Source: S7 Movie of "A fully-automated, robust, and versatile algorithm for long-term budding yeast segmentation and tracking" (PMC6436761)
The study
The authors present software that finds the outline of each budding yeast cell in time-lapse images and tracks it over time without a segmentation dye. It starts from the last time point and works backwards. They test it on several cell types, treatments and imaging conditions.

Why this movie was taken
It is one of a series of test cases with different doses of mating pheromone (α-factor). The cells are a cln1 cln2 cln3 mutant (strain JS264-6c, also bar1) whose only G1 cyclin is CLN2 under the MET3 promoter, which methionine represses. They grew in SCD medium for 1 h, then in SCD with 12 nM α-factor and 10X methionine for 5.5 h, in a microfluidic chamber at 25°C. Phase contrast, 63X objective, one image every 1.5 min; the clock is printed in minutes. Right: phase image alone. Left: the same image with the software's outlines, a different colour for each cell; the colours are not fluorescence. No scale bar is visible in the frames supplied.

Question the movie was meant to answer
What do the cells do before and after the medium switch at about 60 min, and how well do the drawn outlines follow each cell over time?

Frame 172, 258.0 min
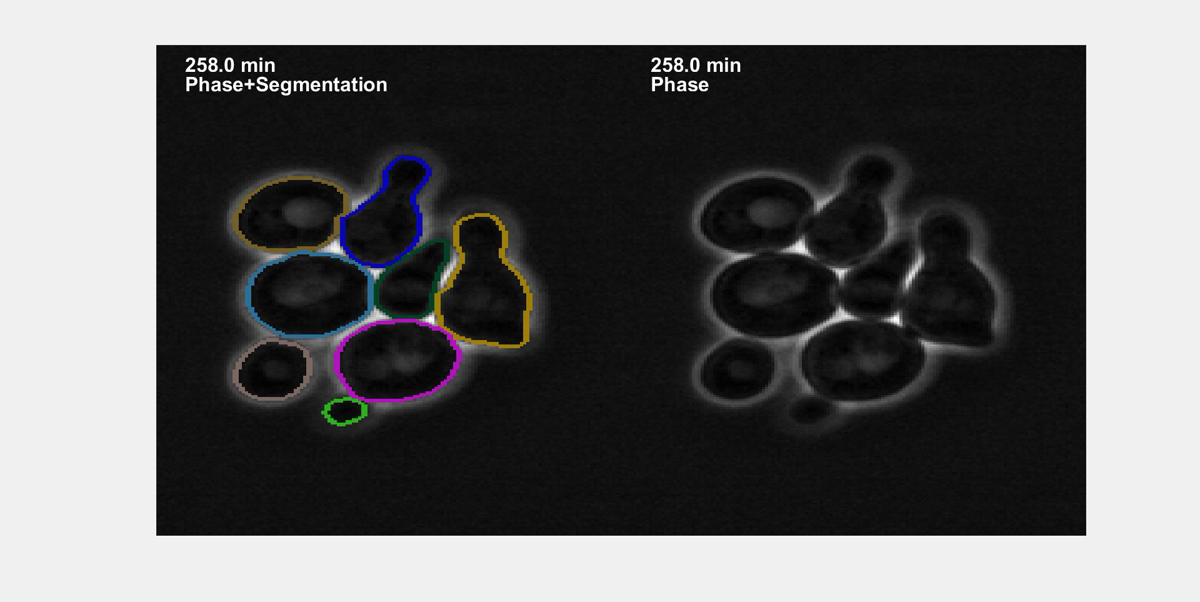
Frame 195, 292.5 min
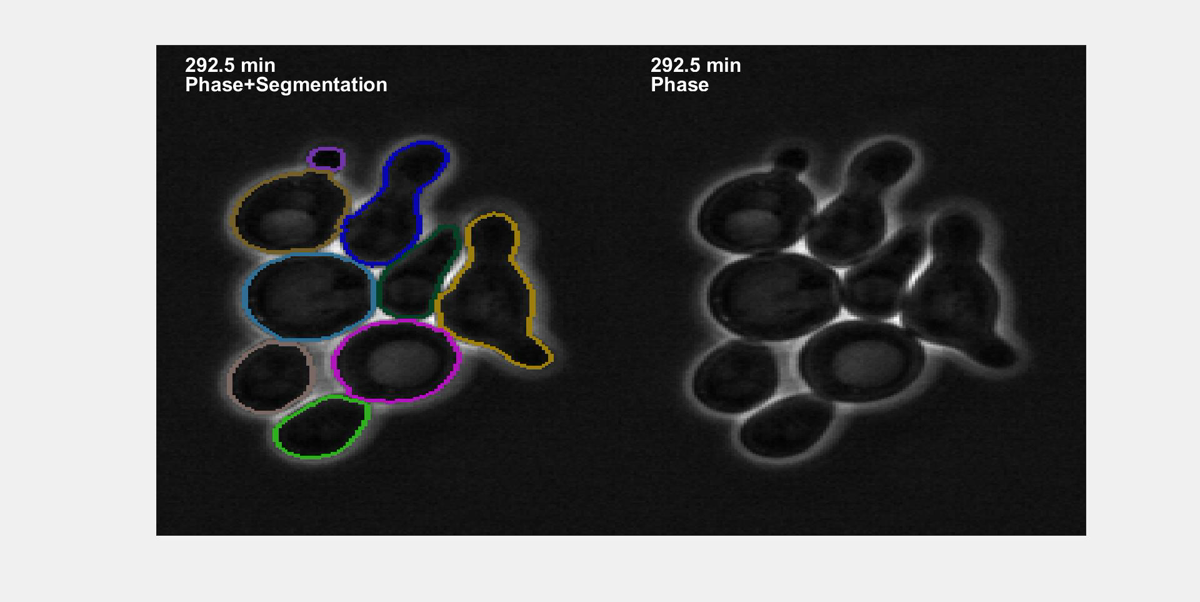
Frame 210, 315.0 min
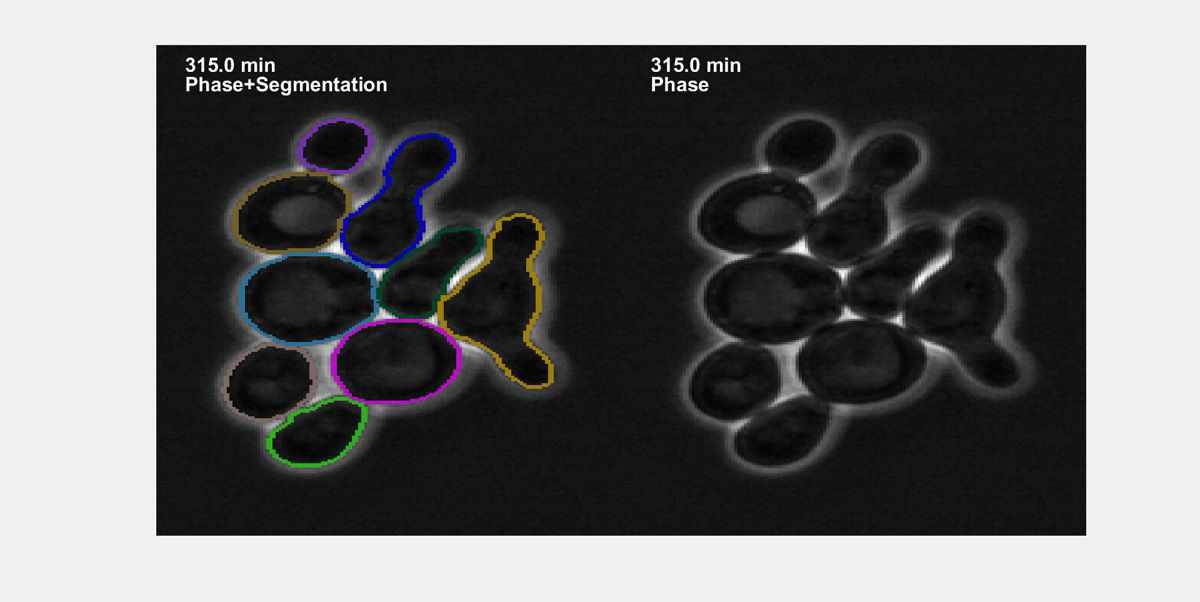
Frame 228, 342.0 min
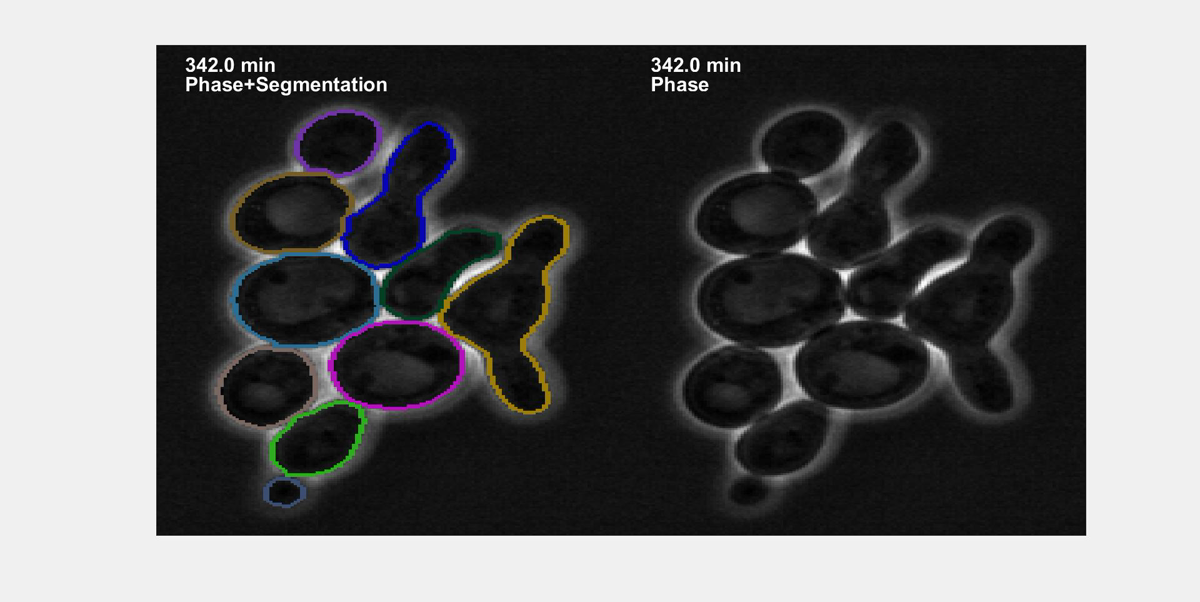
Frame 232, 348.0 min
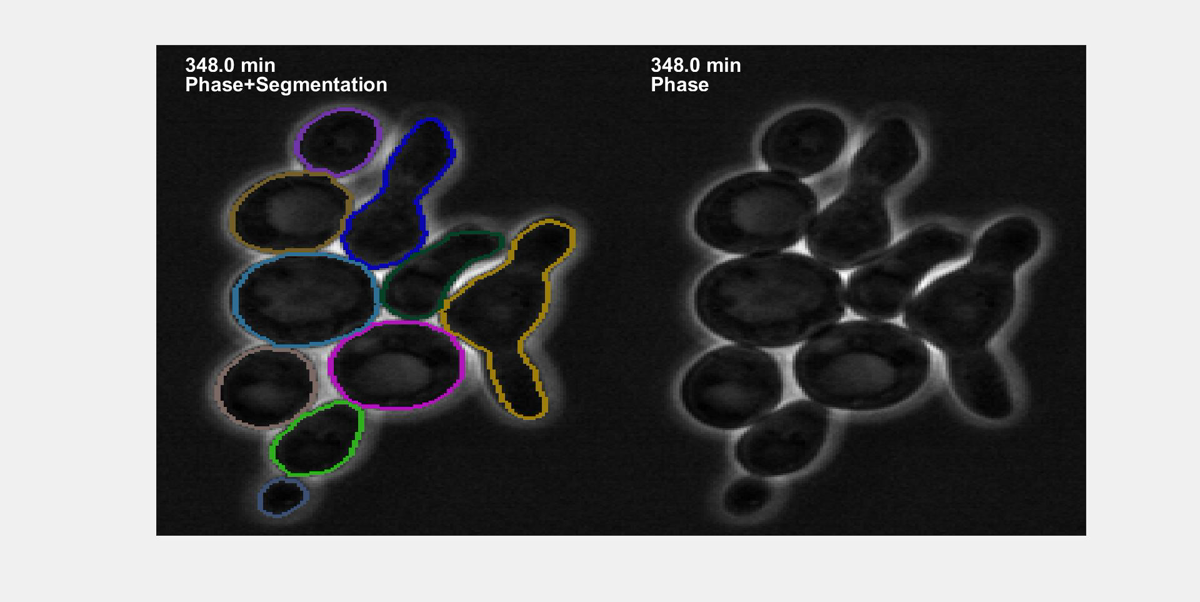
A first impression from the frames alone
The newborn daughter buds before her larger mother rebuds. Seen: a bud appears by 250.5 min and itself buds by 328.5 min, while its much larger mother shows her next bud only at about 361 min. Established: budding yeast daughters normally spend longer in G1 than their mothers. In the known pheromone-memory phenomenon involving Whi3, escaped mothers stay refractory while daughters become sensitive again. This pair runs opposite to both. Inference: the daughter may inherit enough Cln2 or little Far1, and loss of CLN3 may remove part of the usual daughter-specific delay. One pair cannot establish a rule, and the larger cell's post-switch bud does not behave this way.

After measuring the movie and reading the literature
Newborn yeast daughter budded before her larger mother
In one mother-daughter pair of yeast that slipped out of a combined nutrient- and pheromone-imposed arrest, the large newborn daughter budded about half an hour before her mother, but across the pairs that could be ordered most mothers went first, so this looks like an exception and not a rule.

What counts against a rule comes first. Of about six pairs whose order can be judged in S3, S5 and S7, two are daughter-first (this one, and one apparent pair in S5) and four are mother-first (one probable, one apparent). In this same movie the light-blue mother buds again at about 230 min, before the tan daughter she made near the switch, who buds at about 280 min. The tests that would show a cause, Cln2, Far1 and septin reporters, cannot be run on phase images.

The single observation holds. The smaller escaped cell (magenta) buds at about 249 min. That daughter makes her own bud at 325-328 min. The mother's next bud appears at about 357-361 min, rising out of focus at her lower edge. Aligning its growth with that of the first bud puts its onset about 72 frames after the first, near 357 min, so a hidden bud does not reverse the order. Body growth agrees: the mother stops enlarging while she carries each bud and grows in between, and the daughter stops as her bud emerges. The daughter led by roughly 32-36 min. Division is unmarked, so G1 lengths are inferred.

How surprising is it? Normal daughters wait because they are small and because Ace2 and Ash1 lower CLN3. CLN3 is deleted here, and this daughter was larger than the founders were at 70.5 min. In the same genotype class, Cln2 pulses abolish the mother-daughter difference. First daughters of cells escaping pheromone are large and about half inherit the escaped state, so a budding daughter does not contradict the memory work. Her mother also budded instead of shmooing.

Against this reading: daughters can be slower even at equal large size, though that was in CLN3 cells; before the switch, with CLN2 on, a founder budded again before her apparent daughter; and the no-pheromone movie gives one clear and one probable mother-first pair. The bias is therefore weakened at most, not gone. A branched S5 daughter looked like a repeat but is a neckless shmoo. S4 and S6 offer no scorable pair.

The source paper uses these movies to test segmentation; the text, Fig 5, Fig 10 and S1 Text give no lineage order.

Conclusion: one real, clear reversal, most simply explained by noisy, leaky escape (inference, about 60%). It is a new instance of known variability and supports no rule about daughters.

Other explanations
1. The daughter specifically inherits more Cln2 or less Far1 (about 15%). Needed test: Cln2/Far1 measured in the pair; cannot be run on phase images. For: both proteins control Start under pheromone (established knowledge). Against: one clear pair; brown, the light-blue cell's post-switch daughter, does not bud for about 159 min after emerging.
2. The mother is specially delayed by retained Far1, oversize or renewed arrest (about 15%). For: her 108-112 min interval, with body growth resuming roughly between frames 190 and 237. Against: the light-blue mother does not rebud in about 159 min, so this mother is not exceptional.
3. Tracking, parentage or hidden-bud artefact (about 5%). Against: growth plateaus match both buds to their parents; growth alignment puts the mother's onset after the daughter's. Residual doubt: no septin marker; the cyan bud starts out of focus.
4. Whi3-type memory (about 5%). Whi3 acts on CLN3 mRNA, absent here. Both cells bud, so the pair does not contradict the memory model either.

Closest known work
Nearest: PMC9917509 (opened). Same: large first daughters of cells escaping pheromone often bud on birth (46.5%), bigger ones more often. Differs: wild-type G1 cyclins, 7 nM; the sections read do not compare mother and daughter rebudding order. 
PMC2194624 (passages opened): cln1 cln2 cln3 MET3-CLN2 under Cln2 pulses loses mother-daughter asymmetry in Start timing; no pheromone, no reversal in the passages read. 
PMC2756959 (passages opened): daughter delay through size and Ace2/Ash1 control of CLN3; cites daughters being slower even when equally large, which speaks against size alone. 
PMC4016136 (abstract only): model of MET3-CLN2 in cln3 cells. 
Left as new: only the reversed order in one clear pair in methionine plus 12 nM pheromone.

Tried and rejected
Mother carrying a bud hidden well before 357 min: rejected by growth alignment and continued body growth to frame 235. Cyan bud belonging to the yellow shmoo: not favoured, since magenta growth stops as it emerges. S5 branched daughter as a repeat: rejected, the lobe has no neck. S5 chain daughter: in the first draft set aside as born before the switch; her bud emerged before it but grew on after it, so she is now counted as an apparent repeat, together with the opposite pair in the same chain. S7 light-blue and tan (frame 153 vs about 187) now counted as mother-first by the same rule. S3 daughter budding at about 225: unresolved, as nearby buds cannot be assigned to her mother. Fixed-window darkness test: failed its positive control, not used.

